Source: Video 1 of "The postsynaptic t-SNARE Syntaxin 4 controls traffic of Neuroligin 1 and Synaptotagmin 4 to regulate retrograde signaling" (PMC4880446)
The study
The authors examine how the muscle (postsynaptic) side of the Drosophila larval neuromuscular junction handles membrane proteins, including the adhesion protein Neuroligin 1 (Nlg1), and compare control animals with Syntaxin 4 mutants.

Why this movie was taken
It is the control-genotype recording of Nlg1 mobility. A dissected, live third-instar larva expresses Nlg1 tagged with the photoconvertible protein Dendra2 in muscle (24B-GAL4 driver). The view is a synaptic arbor on muscle 4. Green is unconverted Nlg1-Dendra2; magenta is the red, photoconverted form. A single confocal plane was imaged continuously for about 10 min. After about 20 s (a figure legend says 1 min), one bouton was targeted with a 405 nm laser until about half of its green signal was converted. Single panel; printed clock, read as min:s, runs 00:00 to 09:43 over 325 frames (about 1.8 s apart if evenly spaced). Scale bar 2.5 µm. The paper describes image stabilisation for analysis; whether this file is stabilised is not stated.

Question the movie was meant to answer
How do the photoconverted and unconverted Nlg1 signals behave over time, in the targeted bouton and in its neighbours?

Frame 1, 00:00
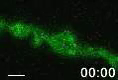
The muscle is displaying Neuroligin 1 on its side of a string of synaptic boutons, and all of it still appears to be in the unconverted state. The motor axon itself is unlabelled. Its boutons sink into the muscle surface, which folds around each one as the subsynaptic reticulum, so the Nlg1-Dendra2 made by the muscle outlines the arbor from the postsynaptic side. The signal is concentrated over a large central bouton and smaller swellings, continues through the narrower stretches between them, and is close to background in the surrounding muscle, so Nlg1 is strongly enriched at the synapse.

In other work, Nlg1 binds presynaptic Neurexin across the cleft and helps organise active zones and glutamate receptor fields. A steady pool like this could be held in place by such binding and by scaffolds, or could be constantly renewed by diffusion along the membrane and by vesicle traffic; one frame cannot tell these apart. Converting about half of the Nlg1 in one bouton will mark those molecules by origin, so their loss, their appearance next door and the entry of unconverted protein can be followed separately. The few specks in the converted channel are probably noise, giving a near-zero baseline.

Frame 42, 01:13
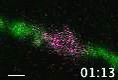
The laser has marked the central bouton's Neuroligin 1, and the marked protein stays there through 01:13. Conversion starts at 00:18 and builds over about seven seconds, while the bouton's unconverted signal falls to somewhat under half its starting level, close to the intended half. Violet light breaks the protein backbone beside the chromophore in this class of fluorescent proteins, and the change is irreversible (PMC5578180), so converted signal now means Nlg1 that was in the illuminated area at that moment. Although the bouton looks almost wholly converted in the overlay, a large unconverted pool remains.

The small swelling next door gains converted signal over the same seconds as the bouton and then levels off, so stray laser light or blur is a likelier source than gradual migration, though very fast early exchange is possible. Its own unconverted signal falls little, so the overlay may exaggerate how much of its Nlg1 was converted. The farther boutons keep mainly unconverted Nlg1, and the border stays in place. A freely diffusing membrane protein could probably cross several micrometres in this time, so Nlg1 is probably slowed by Neurexin or scaffold binding, or by the folded reticulum. The bouton's converted signal is steady from about 00:25 to 01:13, with no early loss.

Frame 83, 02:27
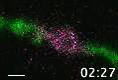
The targeted bouton is keeping its marked Neuroligin 1: about two minutes after conversion the protein still fills the bouton, its converted signal has not fallen since just after the laser, and no front advances into the neighbours. The adjoining small swelling stays mixed, varying from moment to moment while keeping a constant proportion of the bouton's converted signal, which still favours stray conversion over slow arrival. The farther boutons remain mainly unconverted.

This stability argues against rapid exchange of most Nlg1 between boutons, but does not show that each molecule is fixed. Because the mark covers the whole bouton, Nlg1 could move within its reticulum unseen, with the narrow stretches between boutons limiting escape; binding to Neurexin or scaffolds would look the same. No clear return of unconverted Nlg1 is visible either: the bouton's unconverted signal stays close to the same fraction of the next bouton's, though a small delivery by vesicles or diffusion could be hidden.

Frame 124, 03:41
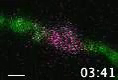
The targeted bouton still holds most of its marked Neuroligin 1 more than three minutes after conversion, but the arbor as a whole is dimming. The bouton's converted signal falls by roughly a tenth between 02:27 and 03:41, the small swelling's falls by about as much, and the next bouton's unconverted signal falls slightly more. A loss shared by marked and unmarked boutons points to bleaching or a slow change of focus, as the arbor drifts sideways, and not to marked Nlg1 leaving one bouton.

Within the bouton the marked protein looks evenly spread at 03:03, forms two patches at 03:16, is denser nearer the small swelling at 03:28 and is broader by 03:41. Its total hardly changes over these seconds, and Nlg1 is unlikely to regroup and disperse this fast across a whole bouton, so noise, compression or small movements of the folded reticulum through the confocal plane are more probable.

The small swelling stays mixed and the farther boutons remain mainly unconverted, so neither gains marked Nlg1 steadily. This extends the evidence for slow exchange between boutons, but still does not separate binding to Neurexin or scaffolds from confinement by the narrow stretches. Pale points inside the bouton fit its leftover unconverted Nlg1 and do not show new delivery.

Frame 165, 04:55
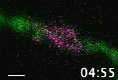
The targeted bouton is still retaining its marked Neuroligin 1 about four and a half minutes after conversion, and exchange with its neighbours remains too slow to see. The dimming begun after 02:27 continues: the bouton has now lost about a fifth of its converted signal, the small swelling about as much, and the next bouton about a fifth of its unconverted signal. The shared loss again fits bleaching or focus better than escape of marked protein. A briefly paler bouton at 04:42 recovers within seconds. At 04:55 the bouton looks denser along its edges than in the middle, but the unevenness is within the usual frame-to-frame variation, so it is not evidence that unconverted Nlg1 has entered.

Pale points appear and vanish where the bouton meets the farther stretch of arbor, without building up there, and the small swelling fluctuates but stays mixed. A membrane protein diffusing at roughly 0.1 µm²/s, a plausible free rate, would typically travel about 7 µm along the arbor in this time, more than the bouton's length. Most Nlg1 therefore moves effectively more slowly, whether bound to partners or delayed by the folded reticulum and narrow connections.

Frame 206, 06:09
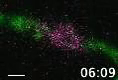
The targeted bouton still holds most of its marked Neuroligin 1 nearly six minutes after conversion, and neither side of the arbor gains a lasting share. Its converted signal, which had been dimming, levels off from 04:55 to 06:09, and the marked protein fills the bouton's middle by 05:07 and stays broadly spread. A slightly paler moment at 05:56 is within the usual flicker. Unconverted Nlg1 in the next bouton goes on fading slowly, as expected if continuous imaging bleaches it.

At the border with the farther stretch of arbor, mixed points come and go without a net gain of marked protein. On the other side, the small swelling at 06:09 looks mixed along one edge and mainly unconverted along the other, but its overall share of converted signal is unchanged and the next bouton has gained none, so this does not show leakage.

Retention also does not prove that Nlg1 stays on the surface: muscle could internalise and recycle it locally within the reticulum without changing this picture.

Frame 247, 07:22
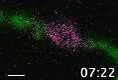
The targeted bouton still holds most of its marked Neuroligin 1 about seven minutes after conversion, with its converted signal level since 06:09. It looks more mixed in places at 06:46 and 06:57 and dense again by 07:22, but its total varies only within the usual flicker, so neither loss nor influx is shown.

The small swelling is mixed for most of this time and mainly unconverted in the single moment at 07:22, while the bouton beyond it stays mainly unconverted. Where the targeted bouton meets the farther stretch of arbor, mixed points recur and are conspicuous at 06:57. A little Nlg1 may be crossing there, but the zone does not advance or hold more marked protein overall, so overlapping blur and noise remain possible.

If vesicles were replacing the synaptic Nlg1 within minutes, the bouton should be turning steadily mixed. Its unconverted signal has fallen less than that of the unmarked boutons, so its relative share has risen slightly; this could be a small slow return of unconverted protein, or a little converted signal spilling into that channel. Either way most Nlg1 here turns over more slowly. Mammalian Neuroligin-1 at neuronal synapses is also replaced over about an hour although single molecules diffuse fast and are only transiently trapped (PMC9083120), so slow exchange need not mean permanent anchoring.

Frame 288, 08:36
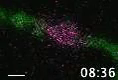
The targeted bouton still holds most of its marked Neuroligin 1 about eight minutes after conversion, with no fall in converted signal since 07:22, and the signal remains dense there at 08:36. The small swelling shows more marked protein where it meets the bouton at 07:35, 07:48 and 08:24, with a paler moment at 07:58 between them, then looks pale and mixed again by 08:36. That back-and-forth fits focus shifts or noise better than Nlg1 arriving and leaving within seconds, and the swelling's average share does not change.

Pale mixed points flicker in the next bouton along at 07:58 and 08:36, but its converted signal stays near the pre-laser level and does not build up, and the mixed border on the opposite side does not advance. Any mobile fraction of Nlg1 leaking outward from a retained majority is therefore too small to see here. Even slow diffusion should carry a few molecules this far, so a small leak is not excluded, but nothing in this interval supports one.

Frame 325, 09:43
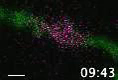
The targeted bouton ends the recording still holding most of its marked Neuroligin 1, over nine minutes after conversion. Its converted signal is about a quarter lower than in the first two minutes, but the small swelling has dimmed in proportion and the farther boutons have gained nothing lasting, so bleaching or focus explains the loss better than escape. The marked protein looks patchy at 08:58, fills the bouton at 09:10 and is broad at 09:32; these passing patterns more likely reflect focus or noise than Nlg1 regrouping.

The small swelling stays mixed, with marked points recurring where it meets the bouton. The next bouton and, at 09:43, the farther stretch are still mainly unconverted. The bouton's farther end looks more mixed in this last frame, but nothing later can show whether that lasts.

Most synaptic Nlg1 therefore does not mix between boutons within ten minutes. Each bouton probably keeps its own slowly renewed pool, so neighbours could contribute little over minutes. The movie cannot distinguish anchoring from confinement or local recycling. Unconverted signal in the targeted bouton has faded by about a third since conversion, against nearly half in the next bouton; this could hide the return of up to roughly a seventh of what the laser removed, or none if some converted signal spills into that channel.

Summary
The muscle folds its membrane around each motor bouton as the subsynaptic reticulum and concentrates Neuroligin 1 there. In other work, Nlg1 binds presynaptic Neurexin across the cleft. At 00:00 the Nlg1-Dendra2 along the arbor is essentially all unconverted. From 00:18 to about 00:25 the laser marks much of the Nlg1 in the central bouton, whose unconverted signal falls to somewhat under half. The small adjoining swelling becomes mixed over the same seconds, probably from stray light or blur.

From then until 09:43 the bouton keeps most of its marked Nlg1. Its converted signal is steady until about 02:27, falls by about a fifth by 04:55 and then nearly levels off, ending about a quarter down. The small swelling falls in proportion and the unmarked boutons fade too, so bleaching or focus explains this better than escape. Passing patchiness (03:16 to 03:41, 08:58) and single paler moments (04:42) reverse within seconds. Mixed points come and go at the bouton's borders without accumulating, and the farther boutons remain mainly unconverted. Each bouton thus seems to hold its own pool of Nlg1, renewed slowly on this timescale. Anchoring to Neurexin or scaffolds, confinement by folds and narrow connections, and local recycling would all fit.

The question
The movie answers this largely for the marked protein. Marked Nlg1 stays mainly in the targeted bouton, and the neighbours keep mainly unconverted Nlg1: compare 02:27, 04:55, 07:22 and 09:43 with 00:00. The small swelling holds about 0.7 of the bouton's converted signal per area from 00:25 to the end, with no sustained gain, and the next bouton's share does not rise. Bulk exchange between boutons within about nine minutes is therefore absent.

The movie does not settle whether a little unconverted Nlg1 returns to the targeted bouton. Its unconverted signal fades by about a third after conversion, against nearly half in the next bouton. Taken at face value this would be a return of about an eighth of what the laser removed, but modest spill of converted signal into that channel would remove most of it. In the paper's Syntaxin 4 mutant recording, marked protein also stays largely in place and the unconverted share also rises somewhat. One recording of each genotype cannot show a difference; separate raw channels from many boutons are needed.

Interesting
First, the small swelling stays distinct from the targeted bouton from 00:25 to 09:43 although the two adjoin. The connection between them may restrict Nlg1, or Nlg1 may be bound on both sides (moderately sure of the separation, unsure of the cause). Converting half a bouton would test this: mixing inside the bouton but not across the neck would favour a barrier.

Second, mixed points recur where the bouton meets the farther stretch (06:57, 07:22, 07:35), yet the border's share of marked protein is the same early and late. A small mobile fraction of Nlg1 might cross there, but blur and noise could produce the same points (low confidence). Single-molecule tracking, or the same conversion in fixed tissue, would tell.

Third, the arbor shifts sideways by about 1.5 µm, steadily from roughly 01:30 onward, and the marked and unmarked regions keep their order. Slow muscle relaxation or stage drift could cause this; the synaptic Nlg1 moves with the arbor either way (sure of the shift, unsure of the cause). The shared dimming after 02:27 comes during this drift, so a focus change may accompany it. Imaging muscle landmarks alongside fixed beads would separate the causes.

